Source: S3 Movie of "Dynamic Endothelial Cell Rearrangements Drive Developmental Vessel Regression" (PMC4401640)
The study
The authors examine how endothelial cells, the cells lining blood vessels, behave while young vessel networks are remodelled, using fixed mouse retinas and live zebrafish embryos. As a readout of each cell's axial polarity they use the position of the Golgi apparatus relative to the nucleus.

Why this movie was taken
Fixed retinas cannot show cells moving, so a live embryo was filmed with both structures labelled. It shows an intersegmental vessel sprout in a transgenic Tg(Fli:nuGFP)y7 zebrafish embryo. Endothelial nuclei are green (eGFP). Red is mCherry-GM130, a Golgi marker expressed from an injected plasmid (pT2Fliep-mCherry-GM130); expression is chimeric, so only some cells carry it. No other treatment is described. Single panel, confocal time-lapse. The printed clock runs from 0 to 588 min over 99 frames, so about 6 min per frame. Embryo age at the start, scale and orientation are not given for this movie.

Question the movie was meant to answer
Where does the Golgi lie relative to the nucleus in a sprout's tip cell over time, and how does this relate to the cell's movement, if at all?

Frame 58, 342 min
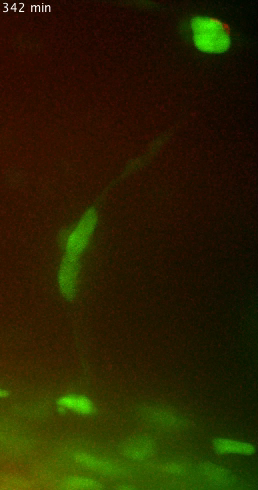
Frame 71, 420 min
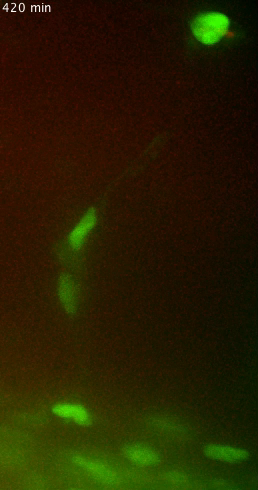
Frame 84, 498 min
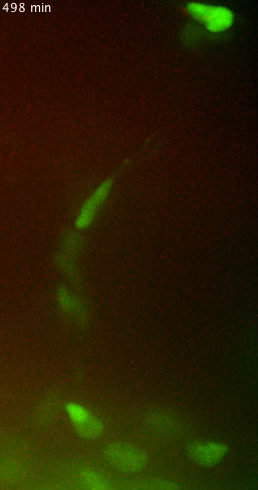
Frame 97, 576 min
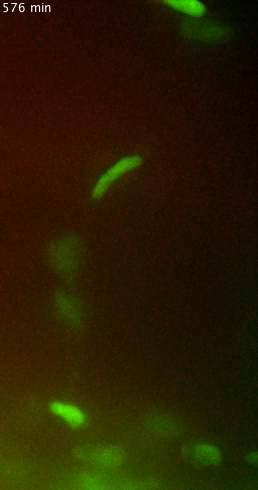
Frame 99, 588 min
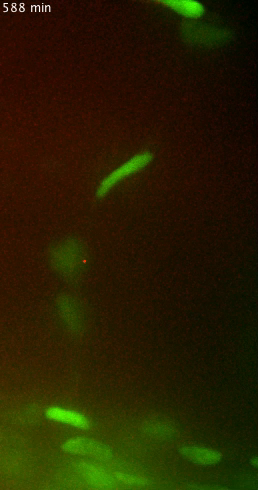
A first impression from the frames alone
Golgi settles on one flank during the stall, then crosses the nucleus and marks the opposite, eventual direction of travel before the cell moves. Seen: GM130 goes from the distal corner (342 min) to one flank (about 366-456 min), where a dim eGFP wedge also forms, but the nucleus never moves that way. GM130 then lies over the nuclear face (474-498 min) and reaches a nuclear beak on the other flank before clear lateral movement from about 510 min. Known: a leading cell of an intersegmental sprout ends by turning to join its neighbours. Inference: a stalled tip cell may test one side and then repolarise, so the Golgi axis would be reversible and would predict direction only after commitment. Whole-cell or nuclear rotation could also carry the Golgi across. It is a single cell.

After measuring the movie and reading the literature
Stalled tip cell's Golgi switches sides before turning
In one filmed zebrafish vessel tip cell that had stopped moving, the Golgi sat on one side of the nucleus for over an hour, then a small piece and later the main mass appeared on the other side before the nucleus shifted that way, although the nucleus was already bulging in that direction.

A vessel sprout's leading cell usually carries its Golgi in front of the nucleus. This movie was published to show that, and through about 300 min it does. The question is what the Golgi does after the cell stops. Everything below is one cell (1 of 1).

First, what could not be shown. No membrane is labelled, so Golgi timing against protrusion is untested. Against nuclear shape, the test went against a Golgi lead: the nucleus's upper-left beak grows from 438-462 min, in step with the first Golgi piece on that side and before the bulk crosses. The Golgi therefore precedes displacement of the nucleus, not demonstrably the cell's commitment.

What is seen: after bleed correction the Golgi mass lies distal to the nucleus at 306-336 min, then on the right flank at +11 to +19 px through 456 min, while the nucleus stays put. It is nearly lost for two frames, lies over the nuclear face at 474-498 min and is 14 px left of centre at 516 min. The nucleus translates left only from about 510-516 min.

It does not cross as one body. A small spot is on the left from 444 min while the main mass is still on the right. Red signal in that sector exceeds 5 noise SD in 0 of 23 earlier frames and 25 of 25 later ones, although three later frames are close to background.

Could the nucleus have turned? Two parts on opposite sides should then move in opposite senses; only the right one crosses. Nuclear texture stays nearly fixed in frames 78-85. Rotation is unlikely; out-of-plane roll is not excluded.

The idea that the cell first 'tested' the right side is weak: the dim green wedge there merges with an out-of-focus neighbour, and left-hand dim signal falls as it rises.

In S6, one cell at the dorsal junction flips its Golgi across the soma in about ten frames, but around lumen formation, where the paper attributes reversals to flow. It does not replicate the turn.

The source paper mentions only Golgi-ahead polarity for S3; Figs 3, 5, 6 and S3, S5 Figs do not show this movie. The principle is known: in RPE1 cells the resting Golgi axis does not predict escape, but axis and motion start to align about 2 h before it, and protrusive signalling can orient the axis. In zebrafish endothelium the Golgi moves to a middle position when migration stops. This is an in vivo example. Only the piece-first crossing around a near-stationary nucleus was not found in print, and it rests on one cell with a fading signal at the field edge.

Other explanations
1. The Golgi follows a left protrusion or deformation already under way. For: beak skew rises at frames 74-78, before bulk crossing at 80-87; protrusions precede trafficking and orient the axis in RPE1. Against: nothing measured here; no membrane label. About 60%; compatible with the best explanation as a description.
2. Whole-nucleus or cell rotation carries the Golgi. For: single 2D view, rounded nucleus. Against: opposite-side parts move inconsistently with rotation; texture stable in frames 78-85 (texture unreliable before frame 75). Roll out of plane not excluded. About 10%.
3. The right wedge was a tested protrusion. For: dim green rises and falls with Golgi residence; faint rightward process at about 246-270 min. Against: left dim signal falls (47 to 23) as right rises (22 to 42), and the wedge runs into an out-of-focus neighbour. About 35%.
4. Bleed-through, focus or display artefact. For: Golgi signal weak after frame 78, nucleus clipped after 510 min. Against: control nucleus, sector test 0/23 against 25/25, bleed-corrected kymograph. About 5%.
5. The left spot is another cell's Golgi or debris. For: chimeric label, red specks elsewhere. Against: moves with this nucleus for 25 frames. About 12%.
6. Onset of lumen or flow. For: S6 and the paper. Against: no read-out here. About 15%.

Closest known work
Nearest: PMC8963884 (opened). RPE1 cells released from round micropatterns: the initial nucleus-Golgi axis does not predict escape direction (36 cells), but axis and motion start to align about 2 h before escape; local Cdc42 activation reorients the axis; protrusions precede trafficking by about 20 min. Same: a resting cell's axis is uninformative, then realigns before it leaves. Differs: cultured epithelial line. Left as new: one endothelial tip cell in an embryo, with a minor Golgi part on the new side before the bulk crosses.
PMC4895482 (opened): zebrafish endothelium; Golgi at the leading edge, quickly moving to a middle position when migration stops; flow polarity reversible. Differs: no side switch before a turn in passages read.
PMC4401640 (source, opened): flow-driven reversal.
PMC5898915 (opened): Golgi in the sprouting direction, centrosome dispensable; no turning event in passages read.
PMC6373915 (abstract only): fibroblast Golgi-nucleus reorientation.
PMC12702683 (abstract only): tip cells with non-directional then directional phases, no Golgi.

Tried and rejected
Against the reading: beak skew is synchronous with the first left spot; right wedge not assignable to the cell; Golgi nearly lost in frames 78-79 so the crossing has a gap; left signal near background in frames 78, 80, 88; the stricter automatic segmentation detects the left spot only intermittently (frames 75, 77, 81, 84 before translation); stalk-control interior outliers 4-4.5 overlap the weakest of the crossing frames. Aorta registration for drift jumped as nuclei moved, so no drift correction was used; the stalk nucleus moves right while the tip nucleus moves left, so one field shift cannot explain both. No frozen frames. Chromatic shift about 1 px with similar scatter, too small for a -21 px spot. Texture rotation unreliable before frame 75. S5 viewed, S4 opened but not viewed: no Golgi label. Searches found no Golgi side switch in a turning tip cell.

